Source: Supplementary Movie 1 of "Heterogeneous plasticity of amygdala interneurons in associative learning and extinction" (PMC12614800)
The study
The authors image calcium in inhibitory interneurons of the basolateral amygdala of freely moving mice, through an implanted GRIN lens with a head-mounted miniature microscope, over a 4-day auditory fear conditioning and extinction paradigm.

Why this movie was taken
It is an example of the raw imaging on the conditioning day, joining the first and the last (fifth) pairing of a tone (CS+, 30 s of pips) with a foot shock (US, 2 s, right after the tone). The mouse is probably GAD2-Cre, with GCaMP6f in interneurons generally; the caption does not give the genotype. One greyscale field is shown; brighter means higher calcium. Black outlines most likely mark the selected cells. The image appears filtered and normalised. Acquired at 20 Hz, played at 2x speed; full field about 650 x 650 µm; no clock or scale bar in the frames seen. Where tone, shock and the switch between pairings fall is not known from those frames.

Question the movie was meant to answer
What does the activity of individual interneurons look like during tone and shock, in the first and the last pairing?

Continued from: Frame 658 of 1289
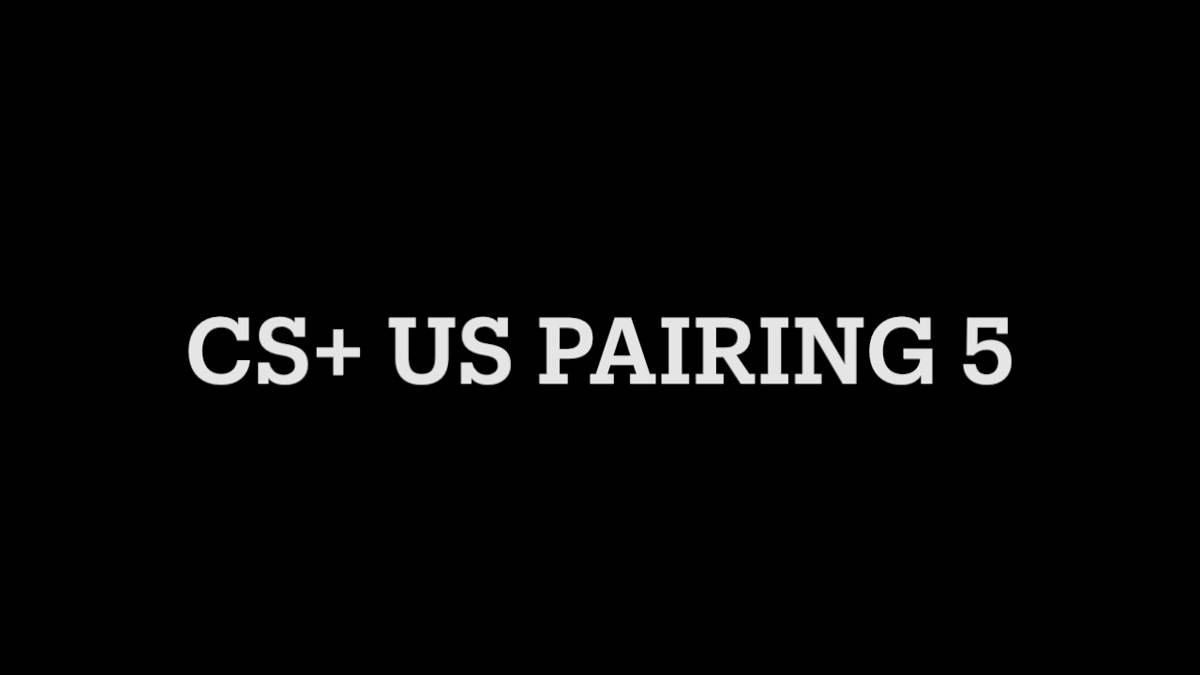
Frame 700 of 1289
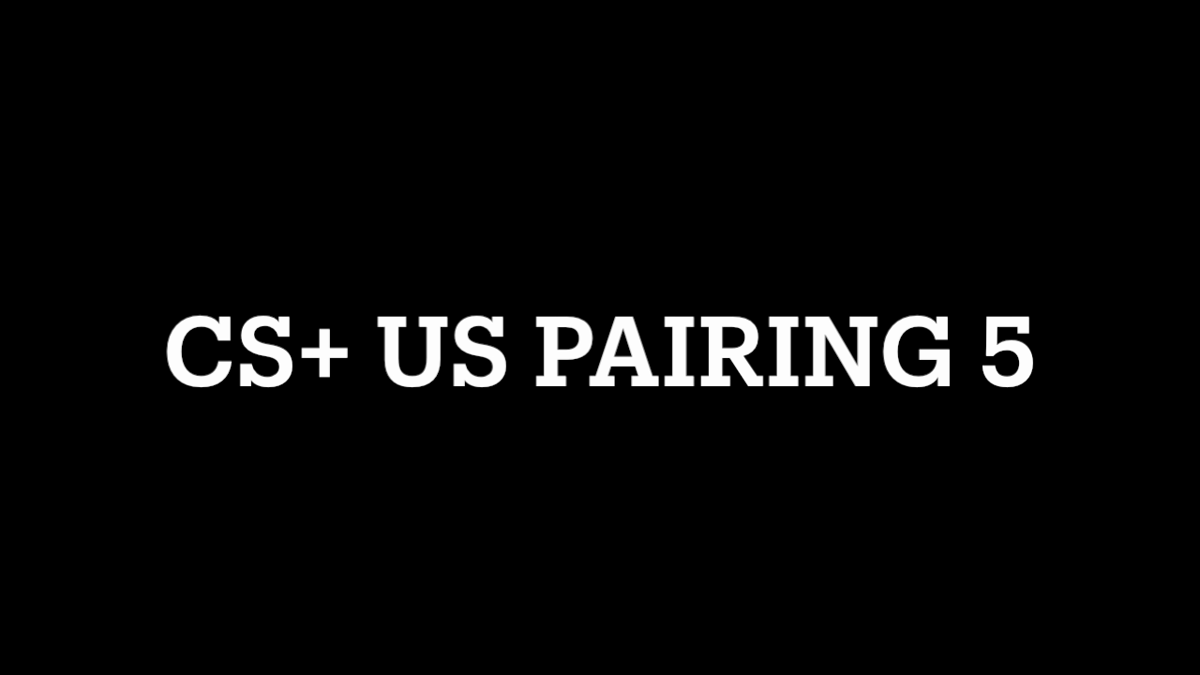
The interneurons are still hidden behind the fifth-pairing title, so this interval gives no evidence about their calcium, and the tissue's state between the pairings remains unknown.

When the cells return, the first thing to read is their activity before the tone. After four shocks the mouse is probably more aroused and may already freeze to the context, so some interneurons could start from a different baseline through neuromodulators or altered local excitation. A cell that is already active before the tone would reflect that lasting state or spontaneous firing, whereas one that changes at tone onset would be a better candidate for a learned tone response.

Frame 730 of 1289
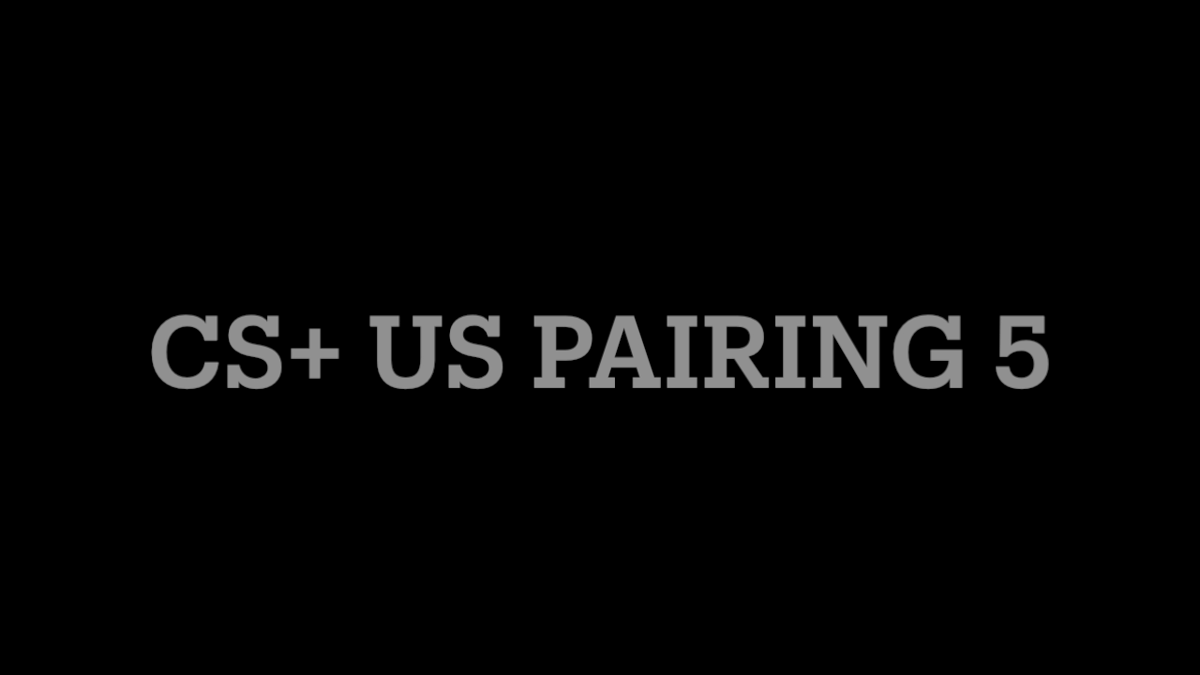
The interneurons stay out of view while the fifth-pairing title fades, so this interval adds nothing about their calcium, and the fading is an edit, not falling activity.

One caution for when the cells return: a similar number of active cells would not mean an unchanged circuit. From other work, interneuron classes can respond in opposite directions during learning. Somatostatin and parvalbumin cells are inhibited during the shock while VIP cells fire strongly, and some VIP cells also respond to the tone alone (PMC10076544). In a probably mixed GAD2 population, such differences could cancel in the overall brightness, so a loss of calcium in one cell at tone or shock may matter as much as a gain in another. A loss is easiest to see in cells that start bright, because a cell already near background has little room to dim. The very brightest central cell is less ideal than it seems: its signal reached the top of the display range before the shock, so only a large fall shows.

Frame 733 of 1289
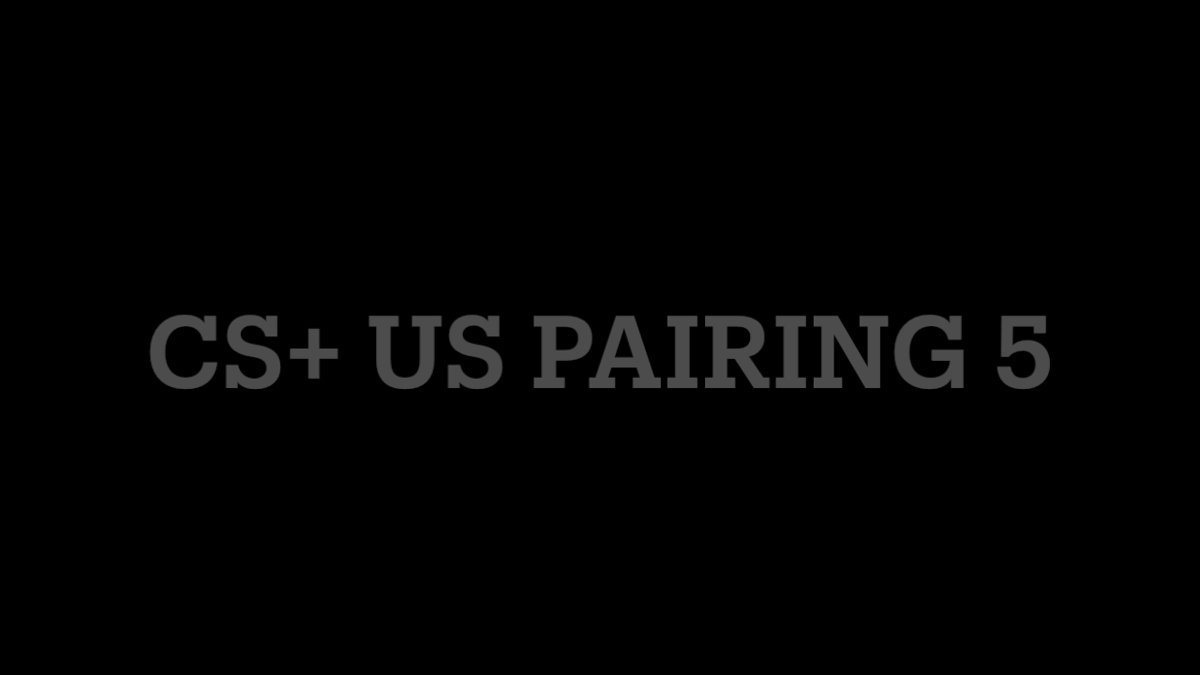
The interneurons are still hidden while the fifth-pairing title fades almost to black, so these few frames say nothing about their calcium.

The hidden gap does matter for reading what comes next. Three pairings, each with a 30-second tone, took place unseen, so well over a minute separates the two recordings, whereas GCaMP6f decays within about a second once firing stops. If the cell that rose around shock offset or the rounder edge cell is bright on return, that cannot be leftover indicator signal from the first shock. It would have to reflect new or continuing firing, or a raised resting calcium level. Any memory of the earlier shocks would more likely be held in changed synapses, excitability or neuromodulatory state, which this indicator shows only indirectly through firing.

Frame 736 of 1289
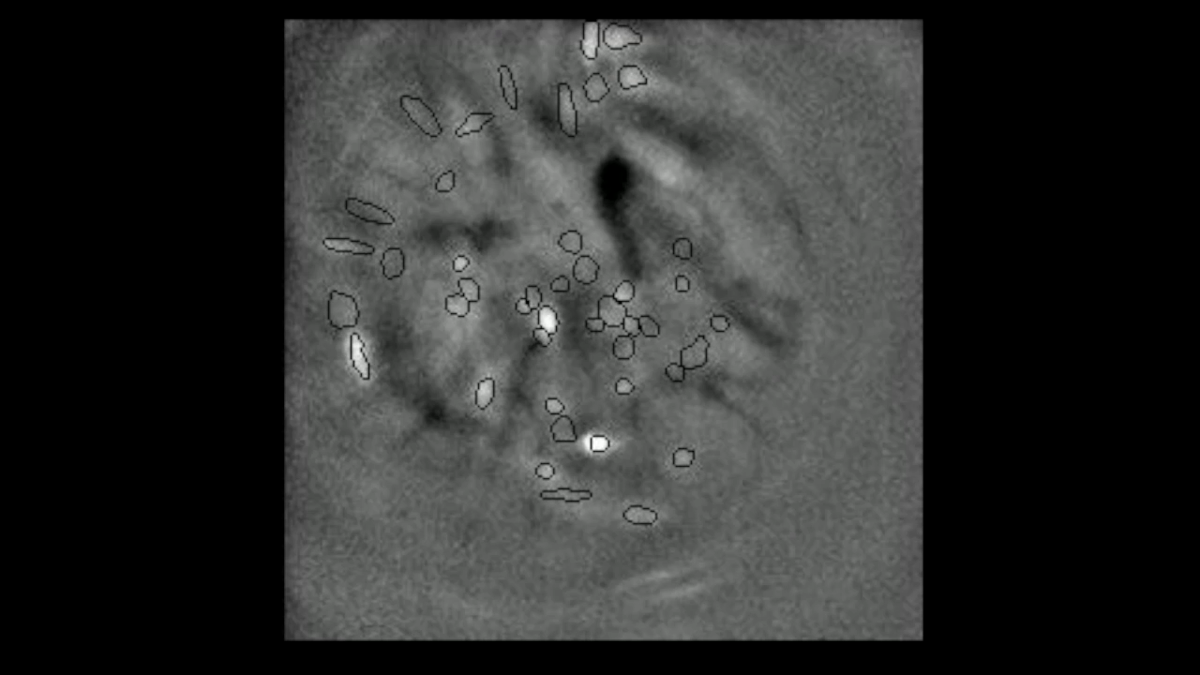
The interneurons are back in view at the start of the fifth pairing, and a few already carry high calcium. With no speaker symbol showing, this is probably pre-tone activity. The matching vessels and outlines indicate the same tissue and largely the same cells. A strong central cell is bright again, which fits the high resting signal I suspected. A small cell that appears to be the late abrupt shock responder is among the brightest, and the elongated edge cell is bright while its rounder neighbour is near background. The cell that rose around shock offset is only modest.

If these matches hold, some shock-recruited cells are now active without a shock, perhaps through arousal, contextual fear or spontaneous firing. A single moment cannot separate these, or a burst from a raised baseline. High signal here also means brightness during the coming tone would not by itself be a learned response; a change at tone onset is needed.

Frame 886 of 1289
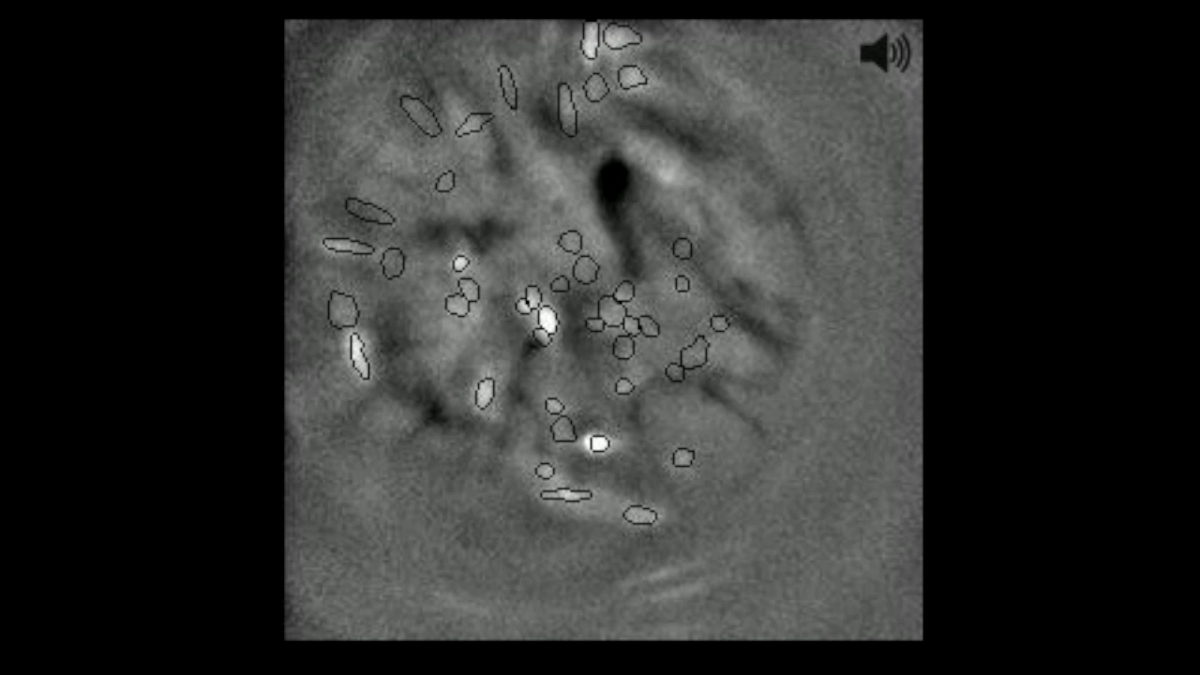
The fifth tone is now playing, and it does not switch on the interneuron population, but a few cells gain calcium around and after its start. As the speaker symbol appears, a small group flashes together for about a second: the small cell between the strong central cell and the late abrupt responder, a small cell beyond the central cluster, and, a fraction of a second later and weakly, the small central-cluster cell. The first two begin to brighten so close to the symbol, perhaps just before it, that this could be a tone-onset response or a chance spontaneous event. These cells also fired in the brief events of the first tone and in the first shock, so they look like a readily co-activated set.

Slower rises follow. A flattened cell at the field's edge beyond the late abrupt responder and two small cells touching the strong central cell climb over several seconds and stay raised, and the small cell beside the transverse vessel starts a slow climb. A cell on the vessel-facing side of the central cluster fades. These lasting rises could reflect learned tone input building through local circuits, shock anticipation or freezing, but one trial cannot separate them from spontaneous activity. Diffuse signal also grows around the flattened cell, so out-of-focus cells or processes may contribute.

The strong central cell, the late abrupt responder and the elongated edge cell stay bright from before the tone, so they are not tone-evoked. The first two are at the top of the display range, so added activity in them could be hidden.

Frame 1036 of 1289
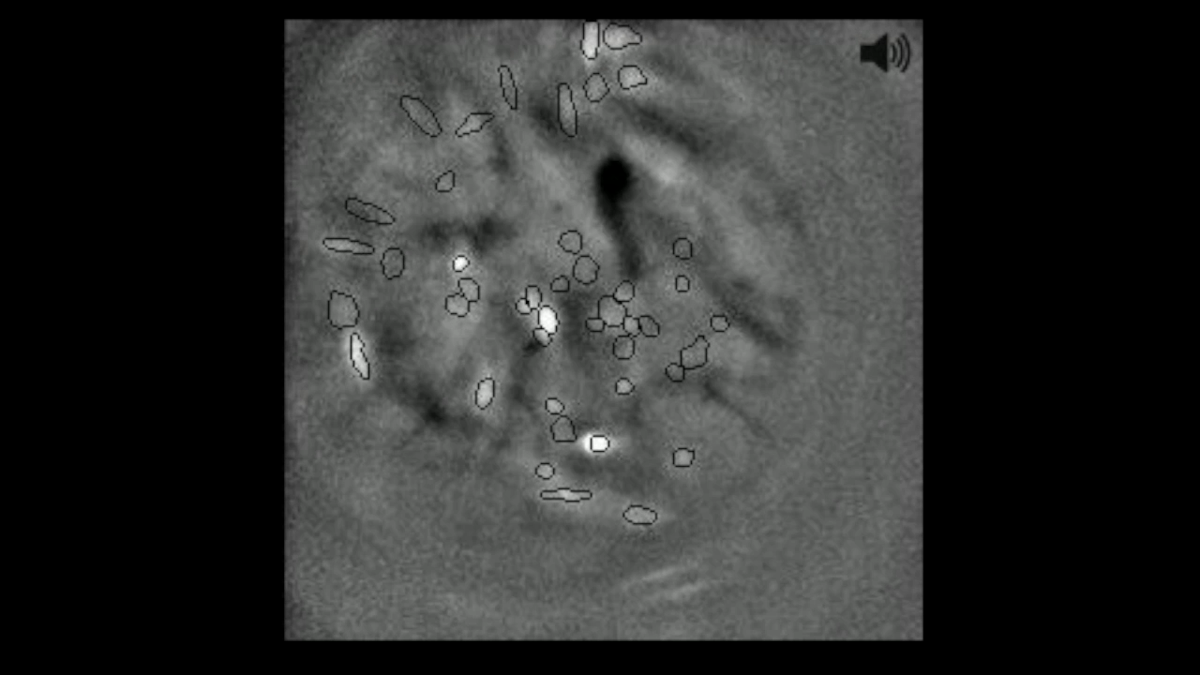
The interneuron population holds nearly steady through the fifth tone, with one exception: the small cell beside the transverse vessel keeps climbing slowly and smoothly, as it has since soon after the tone began. By now it is among the brightest cells. A rise lasting well over ten seconds is far slower than GCaMP6f, so its firing or resting calcium is probably increasing step by step. This makes it the best visible candidate for a tone-related, anticipatory or state-related drive, although one trial cannot rule out a spontaneous drift.

The other cells that gained calcium earlier do not build. The flattened edge cell fades modestly, along with the diffuse signal around it, and the two small cells touching the strong central cell also ease slightly. Their earlier rises therefore look like slow fluctuations or adapting input, so any anticipation here is not shared across cells.

The strong central cell, the late abrupt responder and the elongated edge cell remain bright, as before the tone. Their steadiness fits tonic firing, perhaps supported by arousal, or high resting fluorescence, but for the first two the display limit could also flatten real changes. Any learned change may lie in brief pip responses or in projection neurons, which this probable GAD2 label would not report.

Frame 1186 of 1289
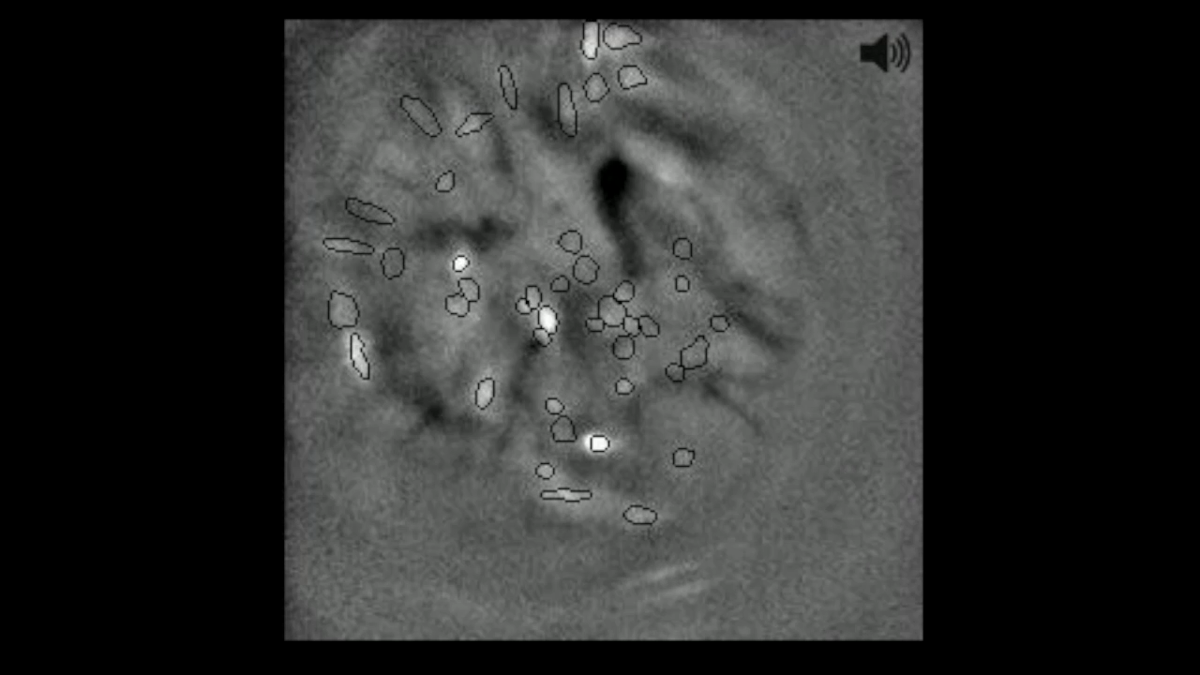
The interneurons stay in almost the same state late into the fifth tone, with no shared calcium ramp building toward the shock. The strong central cell, the late abrupt responder and the elongated edge cell remain bright, and most other cells stay near background. The small cell beside the transverse vessel appears to level off, but it has reached the top of the display range, so whether its climb stops or continues cannot be told. The flattened edge cell and the small cells touching the strong central cell show no lasting reactivation.

A few brief, weak bursts break the quiet. A small cell on the other side of the transverse vessel fires twice, and about 3 s before the shock is due its second burst coincides with small rises in the central-cluster cell and a small cell beyond that cluster. This is the same kind of sparse co-activation seen in the first tone, and it may be a pip response, a movement or spontaneous.

Anticipation is therefore not visible as a population ramp, though a single cell could carry it. Fear memory could also lie in projection neurons, brief pip responses or cells outside this plane. Freezing could keep activity steady by reducing movement-related input, although behaviour is not shown. The near-flat state gives a useful baseline for the coming shock, but cells that are already bright have less visible room to brighten.

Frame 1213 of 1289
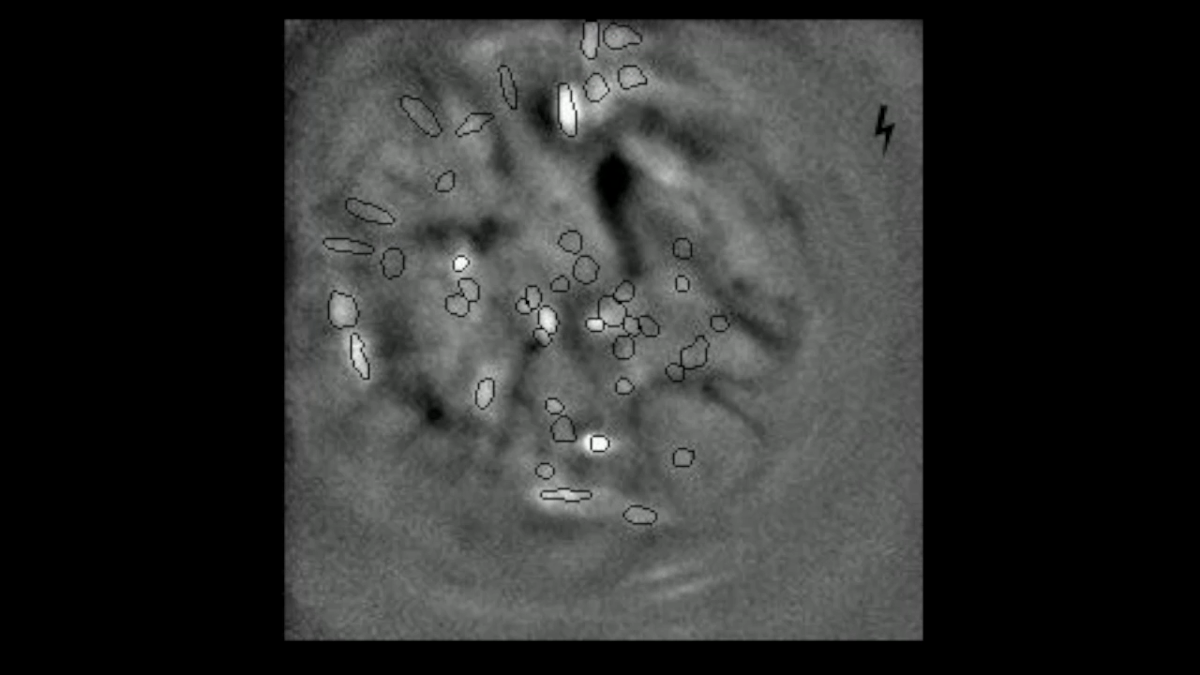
The fifth shock has begun and again recruits a small set of interneurons within about half a second, despite the nearly flat activity late in the tone. An elongated cell near the large vessel, which rose only modestly in the first shock, now fires first and hardest, followed by the small central-cluster cell that also responded to the first shock. That cell's repeat supports a partly stable aversive input.

The rounder edge cell behaves differently from before. It begins to gain calcium during the last second or so of the tone, before the shock, then steps up further as the shock starts; in the first pairing it rose only well after the shock. It is the only cell with a clear ramp at that moment, so this could be a learned anticipatory response, but a spontaneous rise that happened to precede the shock is equally possible from one trial. The flattened edge cell also brightens with its diffuse surround, while the early first-shock responder shows no clear rise yet.

The strong central cell dims, as it did at the first shock, as does an outermost edge cell near the large vessel. Repeated dimming beside recruited cells fits shock-evoked inhibition, though a focus change could recur both times. The late abrupt responder was already bright, so any added firing may be hidden.

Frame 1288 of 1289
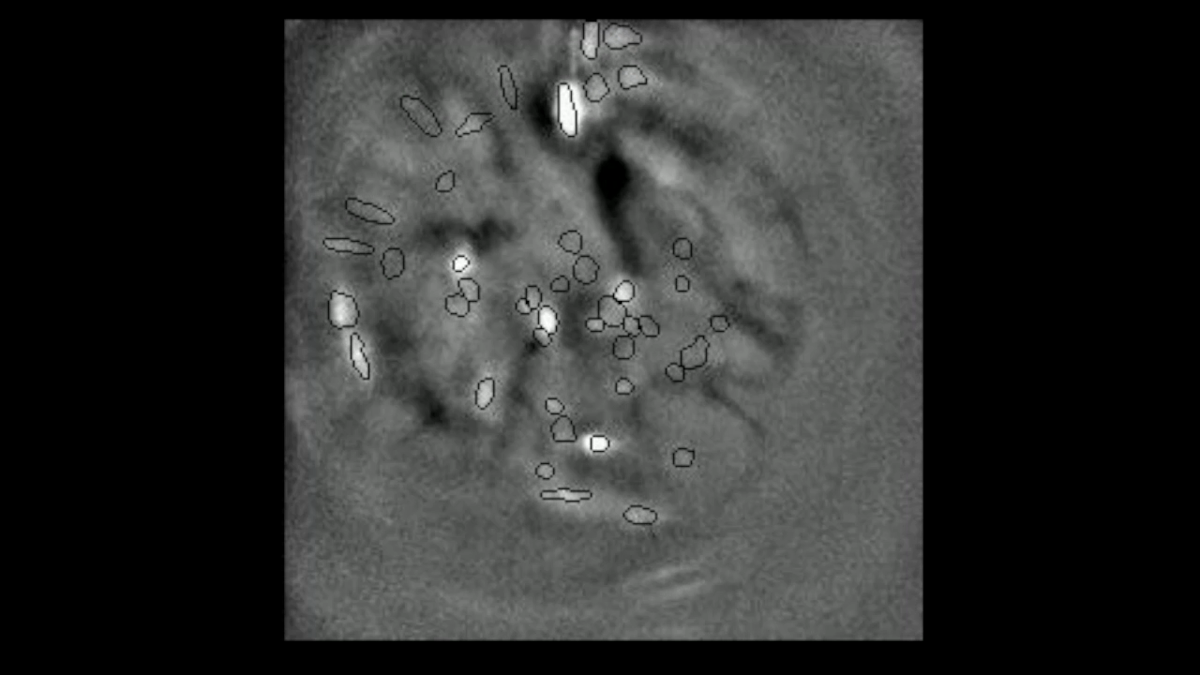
The fifth shock ends, and the interneurons again follow separate time courses instead of switching off together. The early first-shock responder beneath the transverse vessel does fire, but starts about a second into the shock, weaker and only briefly this time. The small central-cluster cell peaks, outlasts the shock by about a second and decays, much as before. The small cell beside the transverse vessel, which dimmed at the first shock, now brightens: its core is at the display limit, but its glow spreads late in the shock and stays after its neighbour has faded. The strong central cell dips further, then recovers fully by the end; transient inhibition followed by release fits, though focus changes could recur too.

The rounder edge cell, already rising before the shock, climbs again after offset, so only the later part of its response resembles the first pairing. Tissue near the large vessel and the field's edge slides by about 2 µm during this stretch, which makes edge cells harder to read. A small cell on the vessel-facing side of the central cluster joins 1 to 2 s after the shock, suggesting recurrent, neuromodulatory or behavioural drive. The elongated cell near the large vessel stays bright, probably firing on.

Across both pairings, shock drives selective, partly repeatable sequences, while tone responses stay sparse. Two trials cannot show whether learning caused the differences.

